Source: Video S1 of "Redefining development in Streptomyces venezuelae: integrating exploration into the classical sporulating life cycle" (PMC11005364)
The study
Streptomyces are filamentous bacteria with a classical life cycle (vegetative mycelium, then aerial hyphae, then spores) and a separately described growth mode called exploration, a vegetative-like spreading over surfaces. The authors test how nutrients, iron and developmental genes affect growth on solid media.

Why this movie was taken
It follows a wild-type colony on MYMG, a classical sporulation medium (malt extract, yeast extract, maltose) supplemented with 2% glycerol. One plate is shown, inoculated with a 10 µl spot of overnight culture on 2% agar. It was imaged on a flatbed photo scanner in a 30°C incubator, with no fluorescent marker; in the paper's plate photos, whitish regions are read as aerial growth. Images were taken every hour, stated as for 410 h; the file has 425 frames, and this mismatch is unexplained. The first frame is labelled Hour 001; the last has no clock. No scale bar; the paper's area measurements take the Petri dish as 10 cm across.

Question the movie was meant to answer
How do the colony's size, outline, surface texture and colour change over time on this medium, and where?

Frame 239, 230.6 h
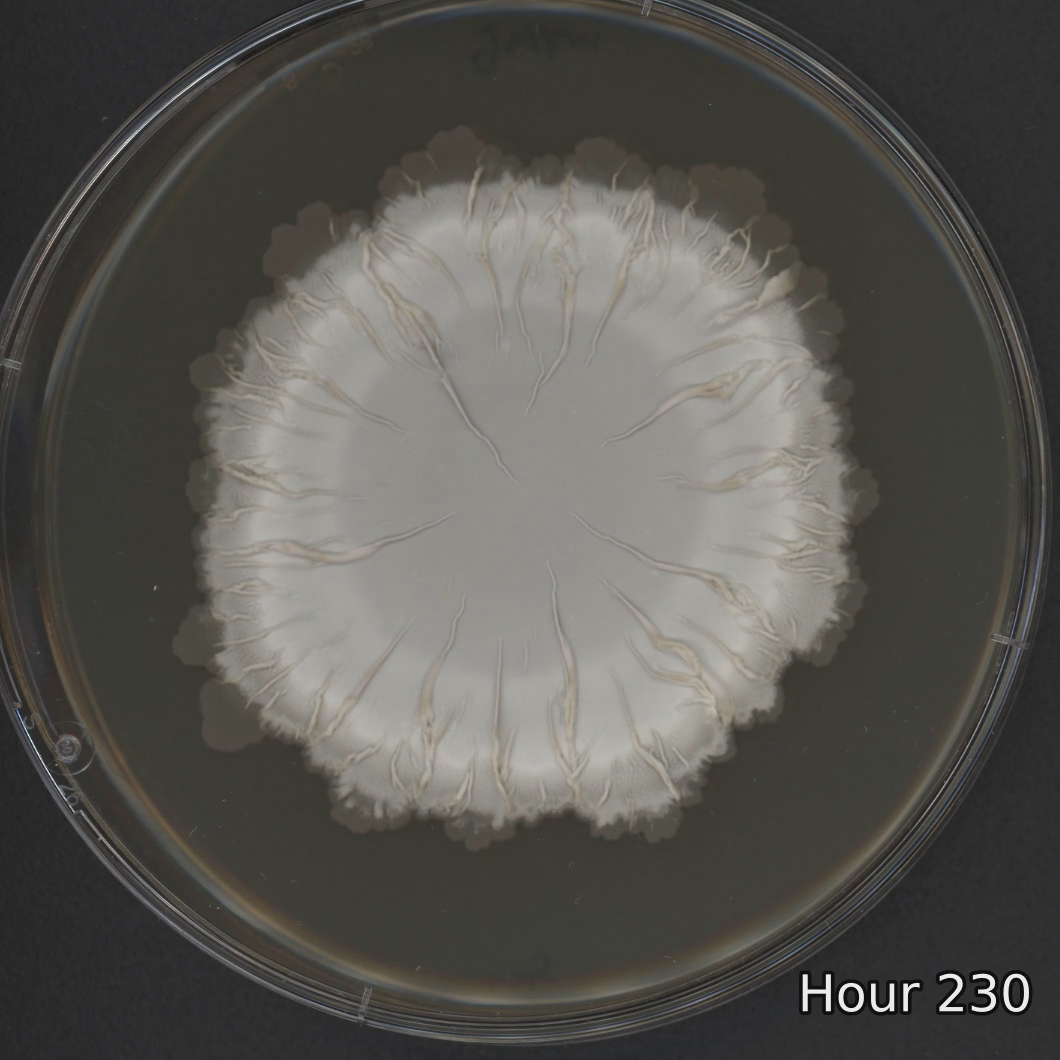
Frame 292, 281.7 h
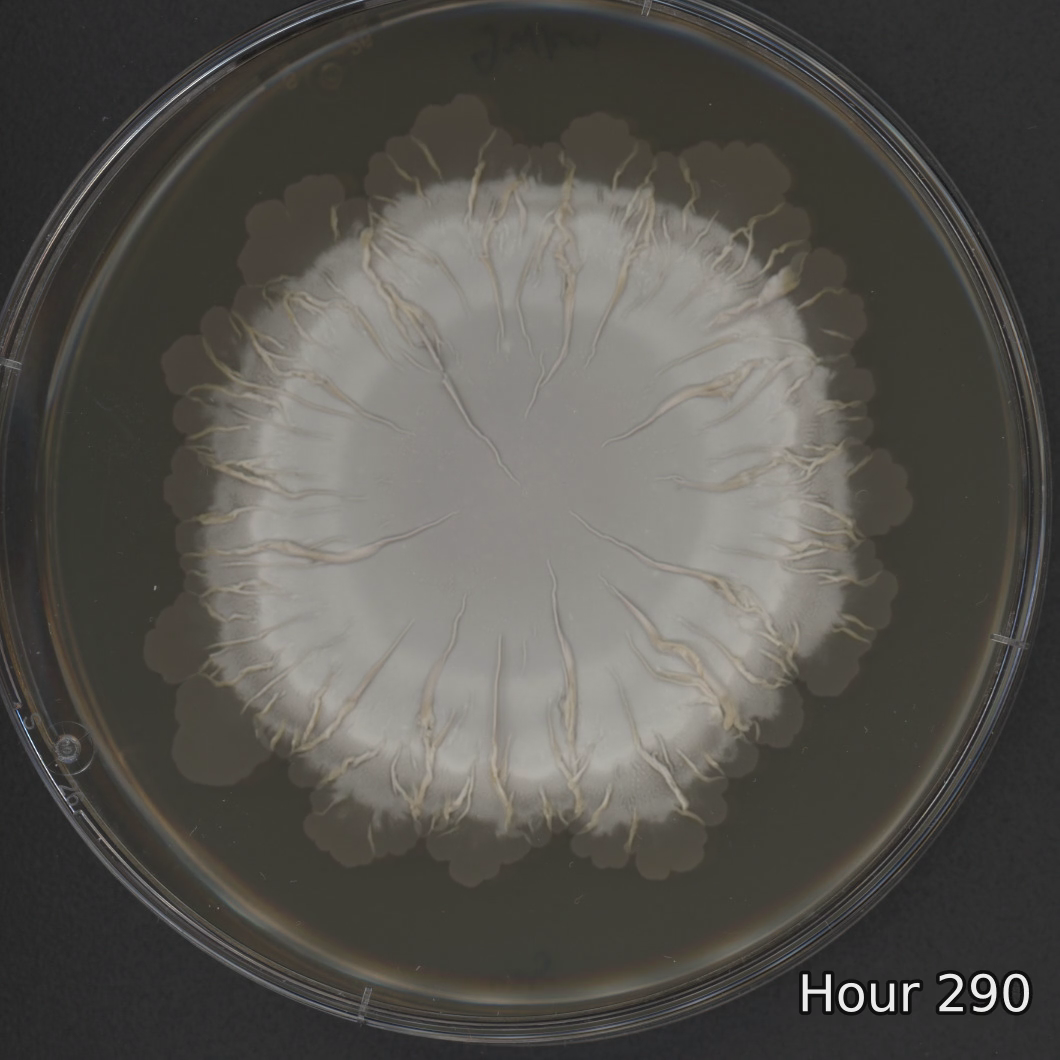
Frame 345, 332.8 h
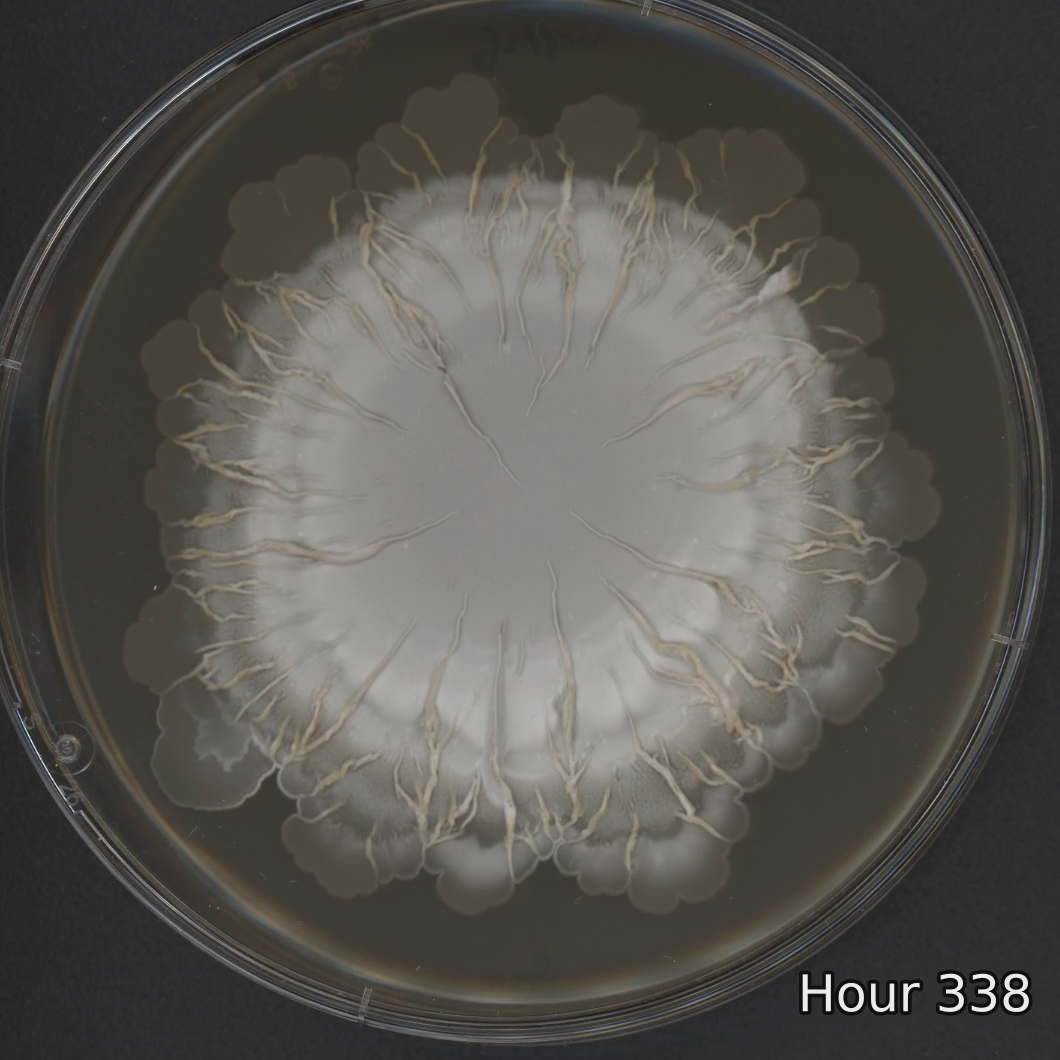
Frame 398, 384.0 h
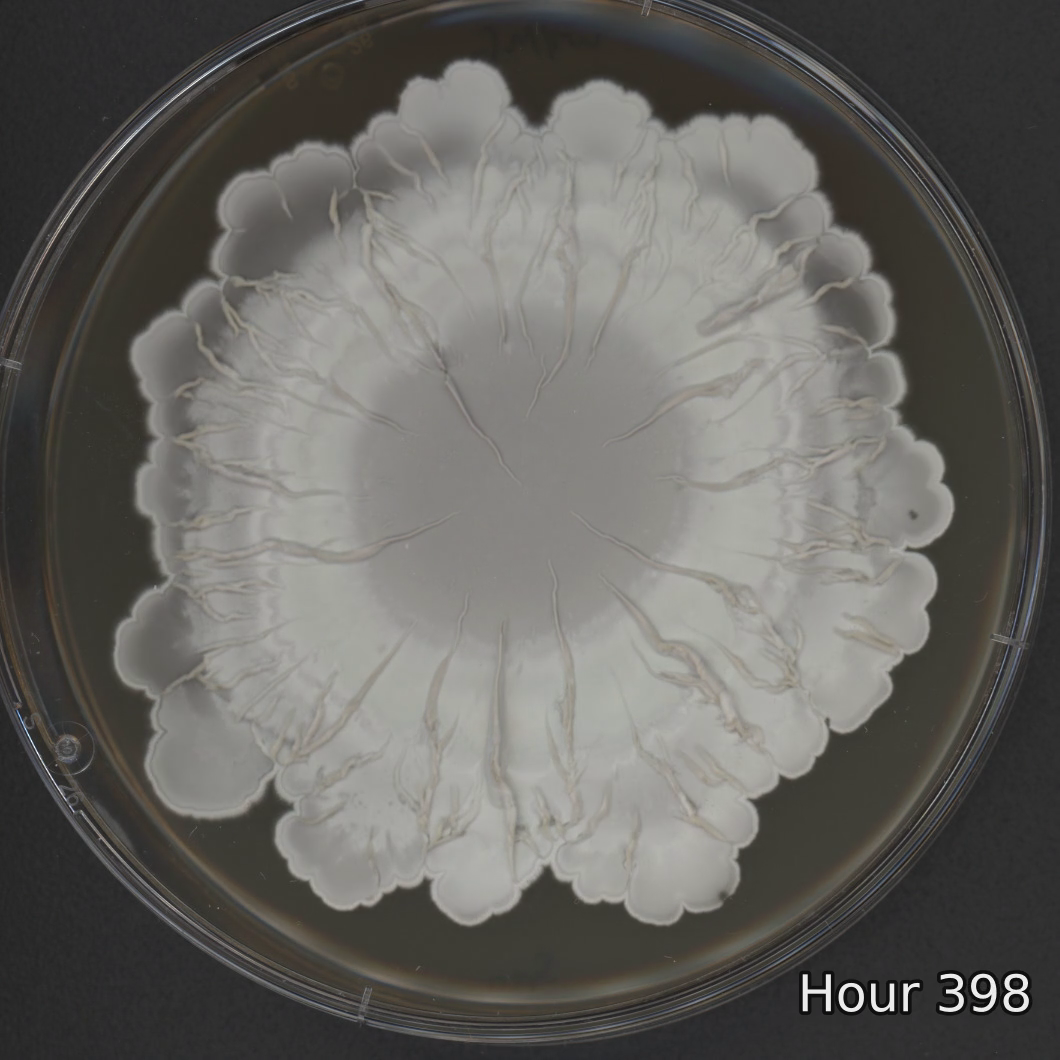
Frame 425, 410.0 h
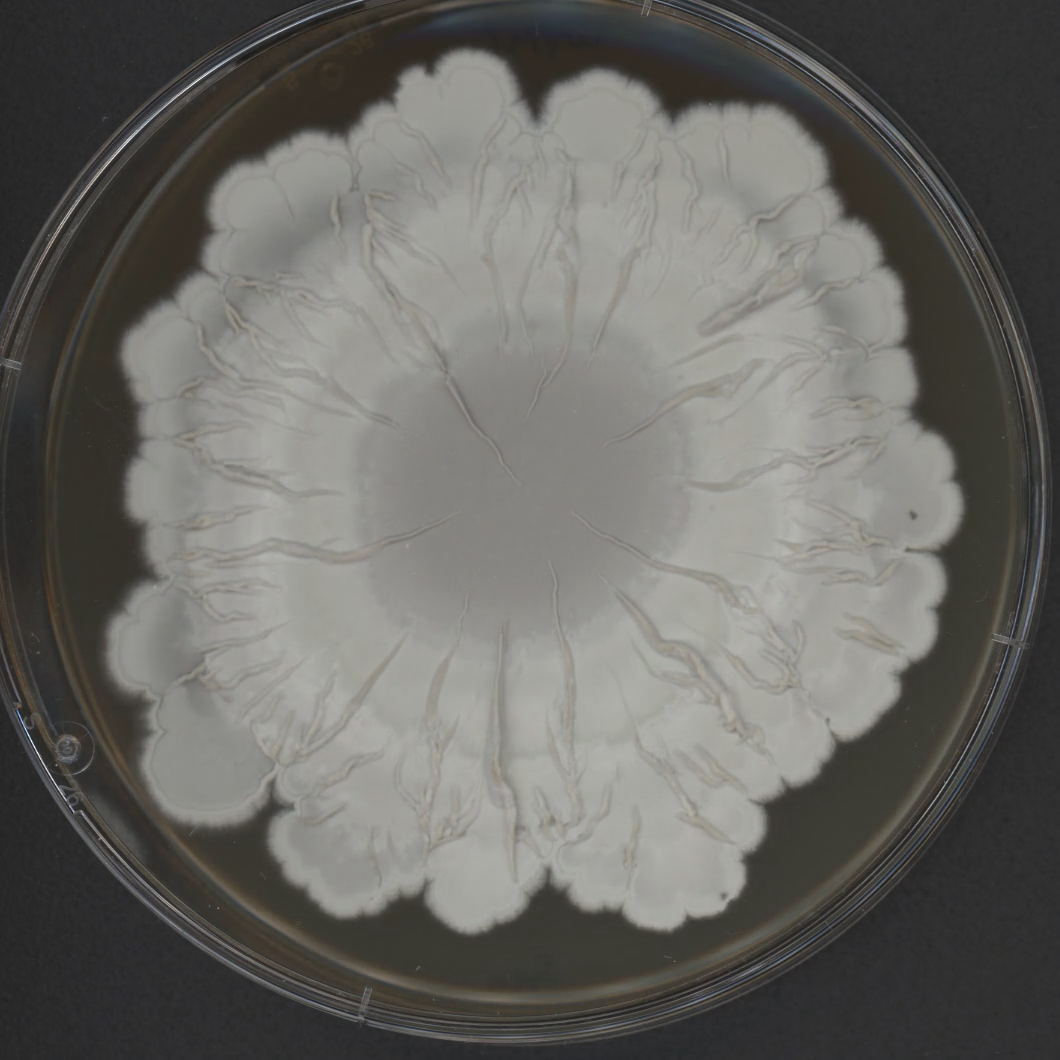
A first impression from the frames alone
Plate-wide switch: lobe whitening, fold fading, belt re-whitening, stronger disc contrast and agar browning fall within about 1-2 days. Seen: between about Hours 362 and 398 upper and left lobes gain white outlines and fill, the thinned belt whitens, the cream folds lose relief and colour, the grey disc looks darker against a brighter surround, and bare agar turns browner. Mycelium of very different ages changes together. Inference: a global trigger such as crossing a water threshold, exhaustion of a shared nutrient, or a diffusible or volatile signal. Fading folds particularly suggest water loss or covering by aerial hyphae. Agar darkening while the colony brightens argues against a simple exposure shift.

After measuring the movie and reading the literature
Old colony whitens again in two uneven episodes
After about two weeks of spreading, the one bacterial colony filmed turned largely white a second time, in two overlapping episodes that began on different sides of the plate rather than everywhere at once.

What the white material is, and what triggers it, could not be tested: the record is one plate, without microscopy, weighing or sampling.

By two weeks this S. venezuelae colony has a pale grey centre, a darkened belt, cream folds, and thin tan lobes spreading over bare agar. The first reader saw the whole plate change at about Hours 362-398. Much of that is there: outer belt, folds and lobes turn white while background, plastic and registration stay constant, so the scanner is not the cause.

"Plate-wide switch" overstates it. First, timing is staggered in two episodes. Around frames 320-350 the lower lobes start (13 of 13 sectors by 342), together with the lower inner belt (4 of 18 sectors). Upper lobes start at 366-390 (11 of 11 sectors). The outer belt rises late in 18 of 18 sectors, but upper ones first (363-373) and lower ones last (379-389), opposite to the lobes. About three quarters of re-whitening pixels still pass half-rise within 364-400. Second, the central disc does not take part: it dims smoothly from about frame 85. Third, agar had been drifting in colour for over 200 h; the extra darkening after frame 370 is real but unequal, and is not browning at the bottom.

Seen: fold colour disappears locally with outer-belt whitening, belt texture is lost, and white outlines thicken into a fuzzy fringe. Inferred, about 60%: a late round of aerial growth covering older mycelium. Drying of a wet surface remains the main rival, about 27%; it suits the fast rise and agar darkening but not the fringe or the staggered order. A contaminant or variant is unlikely but was not sampled.

A single simultaneous signal is contradicted; a graded one is allowed. The opposite lobe and outer-belt orders might suggest that early lobes delay their neighbours, but the early lower inner belt counts against this, and equally strong correlations arise in 3 of 35 circular shifts.

The one other movie, S. lividans, shows no sudden switch, but is another species. All six source figures were viewed; dated MYMG plates of S. venezuelae end at day 7 or 12. The companion MYM plate becomes nearly all white between days 9 and 12, so late whitening may be ordinary. The nearest paper opened describes gradient-dependent, outward developmental waves in S. coelicolor. What is left as new is only this late, non-radial second whitening, once, on one plate.

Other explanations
1. Surface drying (wet translucent mycelium becoming matte white): about 27%. FOR: fast rise across belt radii, dark textured belt becoming matte, agar darkening. AGAINST: outward fuzzy fringe; lower lobes and lower inner belt whiten up to about 50 h before the dark belt between them; folds stay in place. It may act together with growth.

2. One trigger firing everywhere at once: under 10%. Against it: 13 of 13 lower lobe sectors precede 11 of 11 upper ones, and the outer belt has the opposite order. FOR a looser version: 76% of pixels fall in 364-400. A graded signal remains possible.

3. Scanner exposure, plate movement or incubator event: under 3%. Plastic, corners and registration are constant. The S. lividans movie has the same odd 217-to-230 clock step, suggesting but not proving a shared run, and shows no event.

4. Contaminant or white variant spreading from a focus: about 5-8%. The fitted belt front, 34-53 px/h, is dozens of times faster than edge advance at frames 200-300, about 0.45-0.6 px/h. FOR: the paper marks suppressor outgrowths in sigE strains (Fig. 5), so variants do arise in these colonies. Not excluded without sampling.

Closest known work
Nearest: PMC8262882 (passages opened). In S. coelicolor, developmental gene expression advances in outward waves and depends on external gradients. Same: spatially ordered development. Different: species, young colonies, gene reporters, centre-out order.

PMC11005364 (source, passages opened): aerial rings during exploration; its plates stop before this event.

PMC5207766 (passages opened): explorer cells are hydrophilic and emerge from a sporulating mass; passages read do not describe explorers later whitening.

PMC1249576 (passages opened): S. antibioticus surface cultures grow in successive waves after a death round, filling gaps. Different: within 96 h, microscopic.

PMC12211087 (passages opened): trimethylamine restores aerial mycelium in a bald S. venezuelae mutant. Different: MYMG stays neutral in the source paper.

PMC10117723 (abstract only): mycelial regrowth into phage plaques.

Left as new: only the description, on one plate, of a late, non-radial second whitening of an exploring colony.

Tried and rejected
Scanner drift, plate movement and handling at the event: rejected. Disc darkening as part of the event: rejected, smooth trend since about frame 85. Radial order in the outer belt: rejected (R2 0.01). A straight front is only a partial fit (R2 0.55 outer, 0.34 at r 230-270). A top-first order for the whole belt: rejected, 4 of 18 lower inner sectors rise early. Lobe-belt coupling: not established (rho -0.83, n = 32 sectors, but 3 of 35 shifts as negative). Arrest of spread at the switch: not found, area 538 to 581 thousand px over frames 380-424, though fringe and threshold contribute. Automatic left and upper-left edge is unreliable. Literature searches 24-28 and 32-34 found no late re-whitening of an exploring colony; titles and abstracts of open papers only.

